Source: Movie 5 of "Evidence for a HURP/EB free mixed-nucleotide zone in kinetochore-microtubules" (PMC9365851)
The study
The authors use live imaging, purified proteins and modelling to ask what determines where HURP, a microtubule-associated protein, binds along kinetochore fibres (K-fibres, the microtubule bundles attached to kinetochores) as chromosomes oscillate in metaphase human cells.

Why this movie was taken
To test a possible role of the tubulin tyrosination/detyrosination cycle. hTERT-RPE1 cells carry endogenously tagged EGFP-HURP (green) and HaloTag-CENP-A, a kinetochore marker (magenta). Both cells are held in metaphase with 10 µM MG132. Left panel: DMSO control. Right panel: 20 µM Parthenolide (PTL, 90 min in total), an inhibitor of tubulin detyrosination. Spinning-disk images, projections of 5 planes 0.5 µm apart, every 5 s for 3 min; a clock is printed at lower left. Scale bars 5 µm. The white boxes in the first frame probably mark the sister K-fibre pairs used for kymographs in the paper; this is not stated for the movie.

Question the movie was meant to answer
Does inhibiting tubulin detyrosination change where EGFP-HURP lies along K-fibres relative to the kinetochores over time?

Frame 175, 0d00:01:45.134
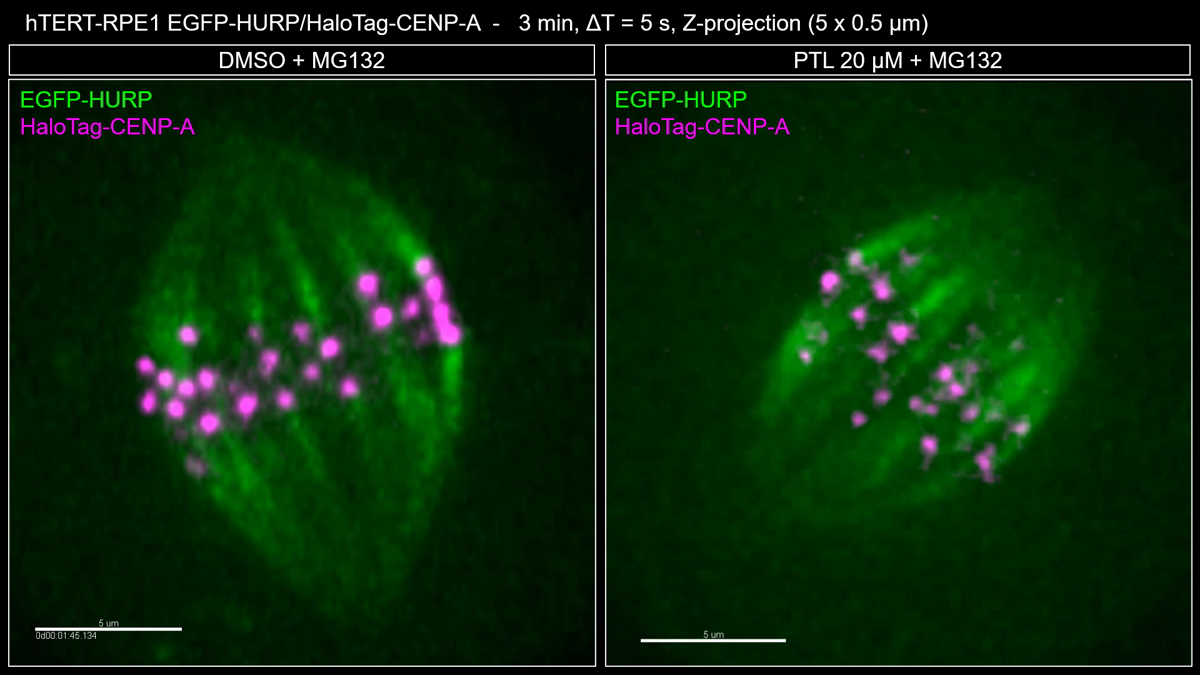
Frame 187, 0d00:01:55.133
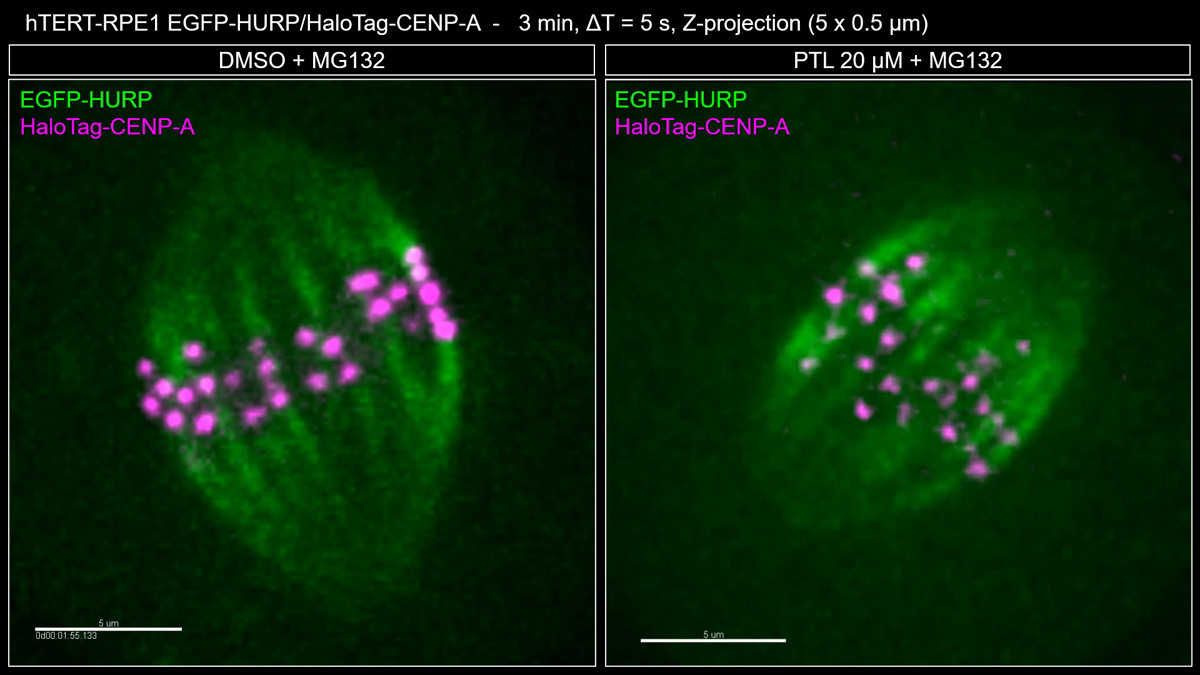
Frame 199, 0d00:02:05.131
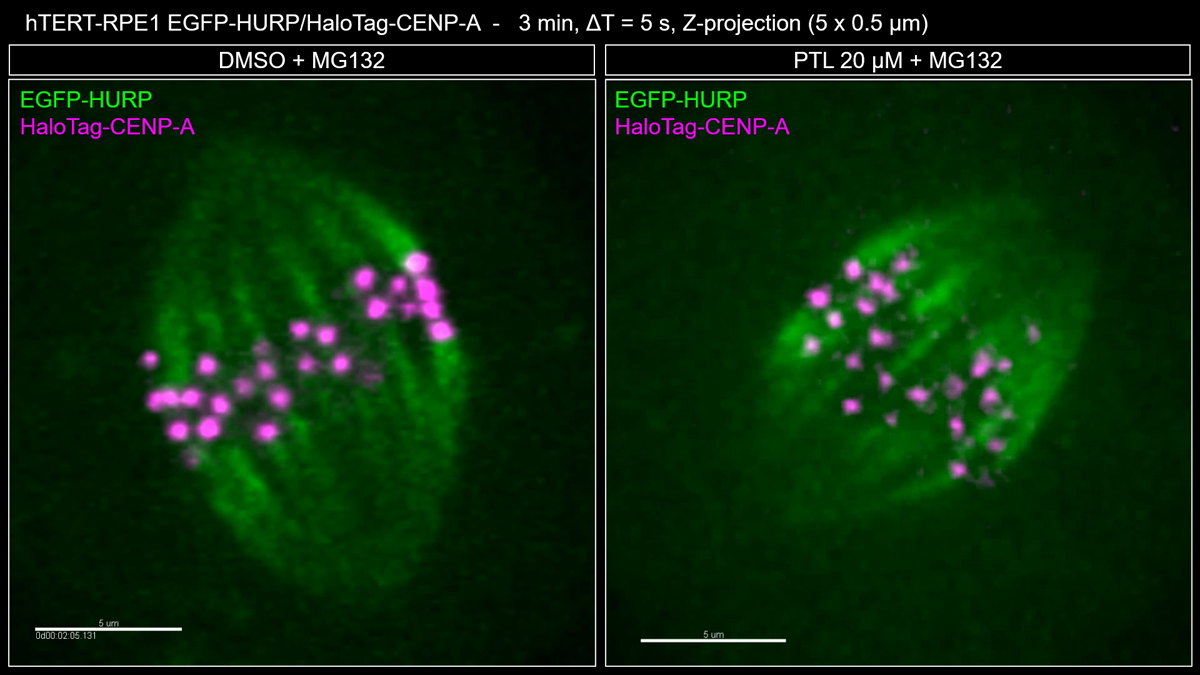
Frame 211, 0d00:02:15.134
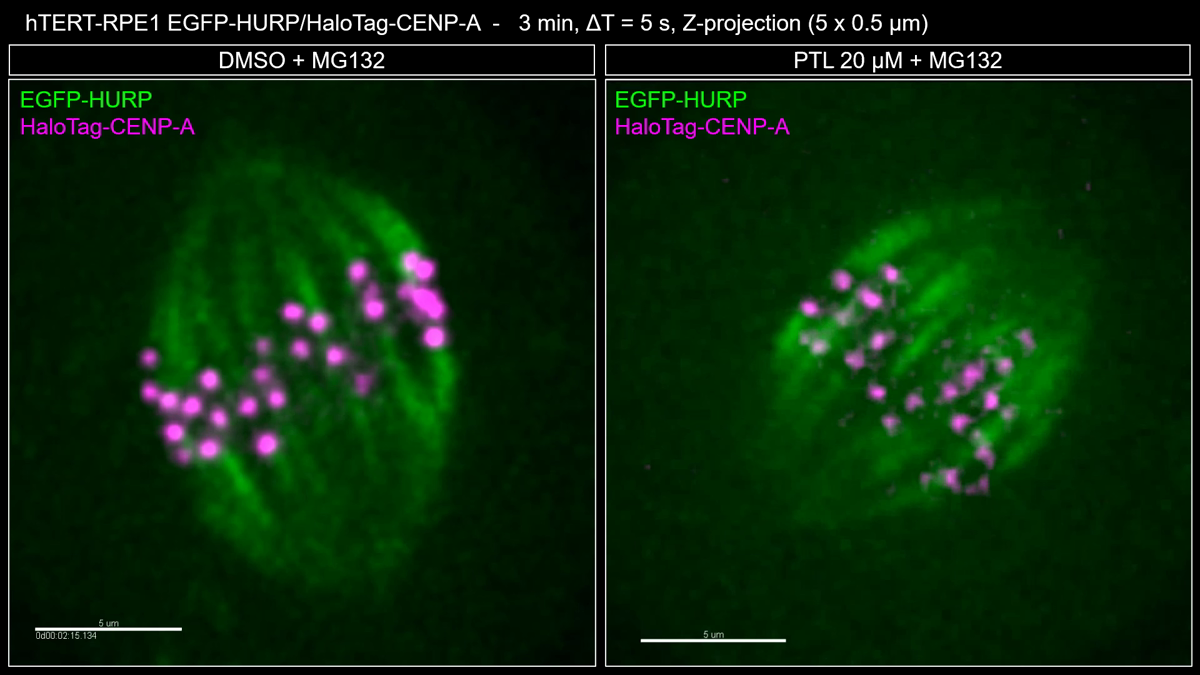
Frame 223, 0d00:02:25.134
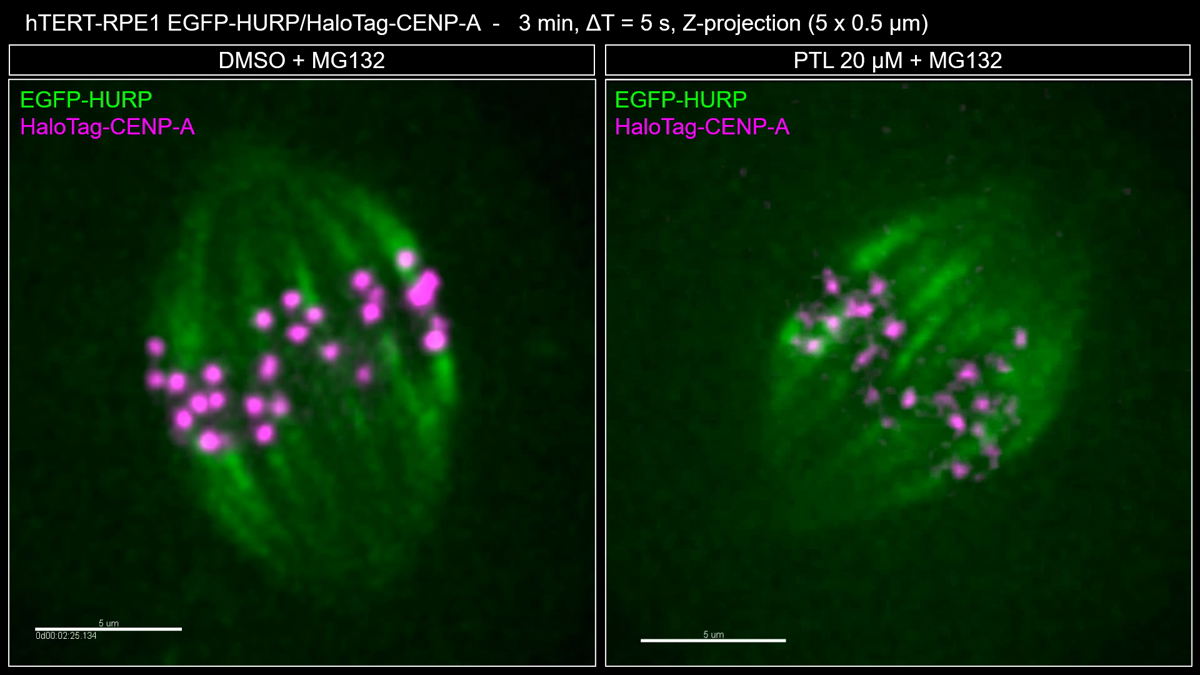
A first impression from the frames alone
The HURP-poor gap stays open while kinetochores slow or pause, instead of filling in. Seen: after retreating, the parthenolide pair nearly stops around 2:05-2:15, yet a dim interval of about 1.5 µm remains between CENP-A and its HURP stripe. Control gaps of about 1-1.2 µm also persist for about 15-20 s around the turning point and close when kinetochores move back. Established: microtubule plus ends carry a nucleotide-dependent cap, usually thought to be well under a micrometre on single microtubules, and poleward flux moves lattice away from kinetochores. Inference: if HURP simply bound any mature lattice and new tubulin matured within seconds, HURP should creep toward a paused kinetochore. A persistent micrometre-scale gap suggests slow maturation, a long mixed-age zone made by many unsynchronised microtubules, or a competitor on fresh lattice. An edge that stays put despite flux also suggests that HURP's zone extends at about the rate flux removes it. Pairing in the drug cell is tentative.

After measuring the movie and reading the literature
HURP-free gap persists when chromosomes slow or pause
In five filmed cells, the stretch of fibre lacking the protein HURP was still there at the end of 71 of 76 short pauses that began with it, a behaviour the source paper already plots and explains, although in the drug-treated cell some gaps did fill during longer pauses.

What could not be tested comes first: no marker of growth, tubulin age or flux is present, so a paused kinetochore here is not known to sit on a non-growing fibre.

HURP marks the kinetochore fibre near the chromosome. As a kinetochore retreats from its pole the fibre grows and HURP is left behind, leaving a bare gap. The first reader noticed that the gap does not fill when the kinetochore slows.

That is correct for the examples given. In the boxed drug-treated pair the kinetochore slows from 0.032 to 0.015 µm/s and almost stops, the gap is still 1.4 µm at 135 s, and the HURP edge is stationary. The stripe lies slightly sideways, so this single match is imperfect. In the control, 12 of 17 kinetochores have a gap at the turn, median 1.0-1.3 µm from 15 s before to 10 s after it.

Across five cells I found 100 pauses of at least 10 s after a retreat. A gap was present at the start of 76, and 71 of those were still open at the end. In a matched test over 15 s, gaps survive pausing (280/318, 88%) about as well as retreat (421/468, 90%), and less well when the kinetochore returns (232/388, 60%; overlapping windows).

Several measurements go against a strong version. Pauses are short (medians 10-15 s). Filling of a few tenths of a micrometre is not excluded. In the drug cell HURP rises during pauses almost as much as on return (+0.073 versus +0.090), and over 20 s only 9 of 15 gaps survive. Gaps close gradually on return, since 60% remain after 15 s.

The interpretation is partly supported. Slow maturation fits, and published HURP exchange (about 10 s) is too fast to be limiting. But flux implies tubulin is still added during a pause, and its expected effect, 0.1-0.3 µm, is below the resolution here. Unsynchronised microtubules may contribute, as K-fibres are reported to be incoherent. None of these causes is separated by the movie.

The source paper contains the result. Fig. 3D shows these very cells; Fig. 1 gives gap length and a 45 s lifetime; Figs 2D and 6C plot HURP around the switch; Fig. 4E and the Fig. 7 model show gaps at the turn; the Discussion concludes that hydrolysis is very slow and that gaps refill after the switch. Only a pause count is added. I score it low.

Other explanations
1) The fibre is still growing during the pause because flux needs plus-end addition, so persistence says little beyond the known lifetime (about 50%, compatible with the best explanation). For: pauses have medians of 10-15 s and the expected flux shift is only 0.1-0.3 µm (my estimate), within the CIs. The reader's inference that HURP's zone extends at the flux rate is thus untestable here.
2) Wrong kinetochore-fibre match or overlap (about 20% for a single drug-cell trace, under 5% for the pool). For: sideways stripe at 115-135 s and persistent measured gap after the turn. Against: the authors kymographed this pair; 3 other movies agree.
3) Mixed-age zone from unsynchronised microtubules (about 35% as contributor). K-fibres are reported as incoherent in PMC4457160. Not separable here.
4) Competitor or other mark on fresh lattice (about 15%). The paper argues against detyrosination; other competitors untested.
5) Bleaching, repeats or focus (under 5%): distinct time points and motion-linked, reversible changes.

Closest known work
PMC9365851 (opened; source, nearest): same phenomenon, same cells in Fig. 3D, same slow-maturation explanation. Left as new: only a count over pauses (71/76) and the matched pause/return comparison.
PMC4457160 (opened, passages): EB3 shows K-fibres are incoherent, with growing microtubules in both directions of movement; no HURP.
PMC10361663 (opened, passages): HURP FRAP and photoactivation; low-dose nocodazole used to suppress flux did not alter overall HURP localisation; no per-kinetochore gaps in the passages read.
PMC11549086 (opened, passages): HURP regulates Kif18A; cites the source; no gap or pause analysis seen.
PMC9364240 (abstract only): length-dependent K-fibre flux.

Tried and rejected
Frame repeats or splicing (none in the window). Wrong pairing as the whole explanation. First pooled run took box outlines in Movies 1 and 2 for kinetochores (Movie 1 numbers of a check affected); redone on loops before the box appears. Edge slopes of individual pauses scatter, with jumps over 1 µm, so not used. Post-turn edge recession in the drug pair (0.02 µm/s) not claimed as flux: stripe off axis. Drug-versus-control difference not claimed: one cell each. 'Closes only once the kinetochore moves back' (my earlier wording) dropped after a check.

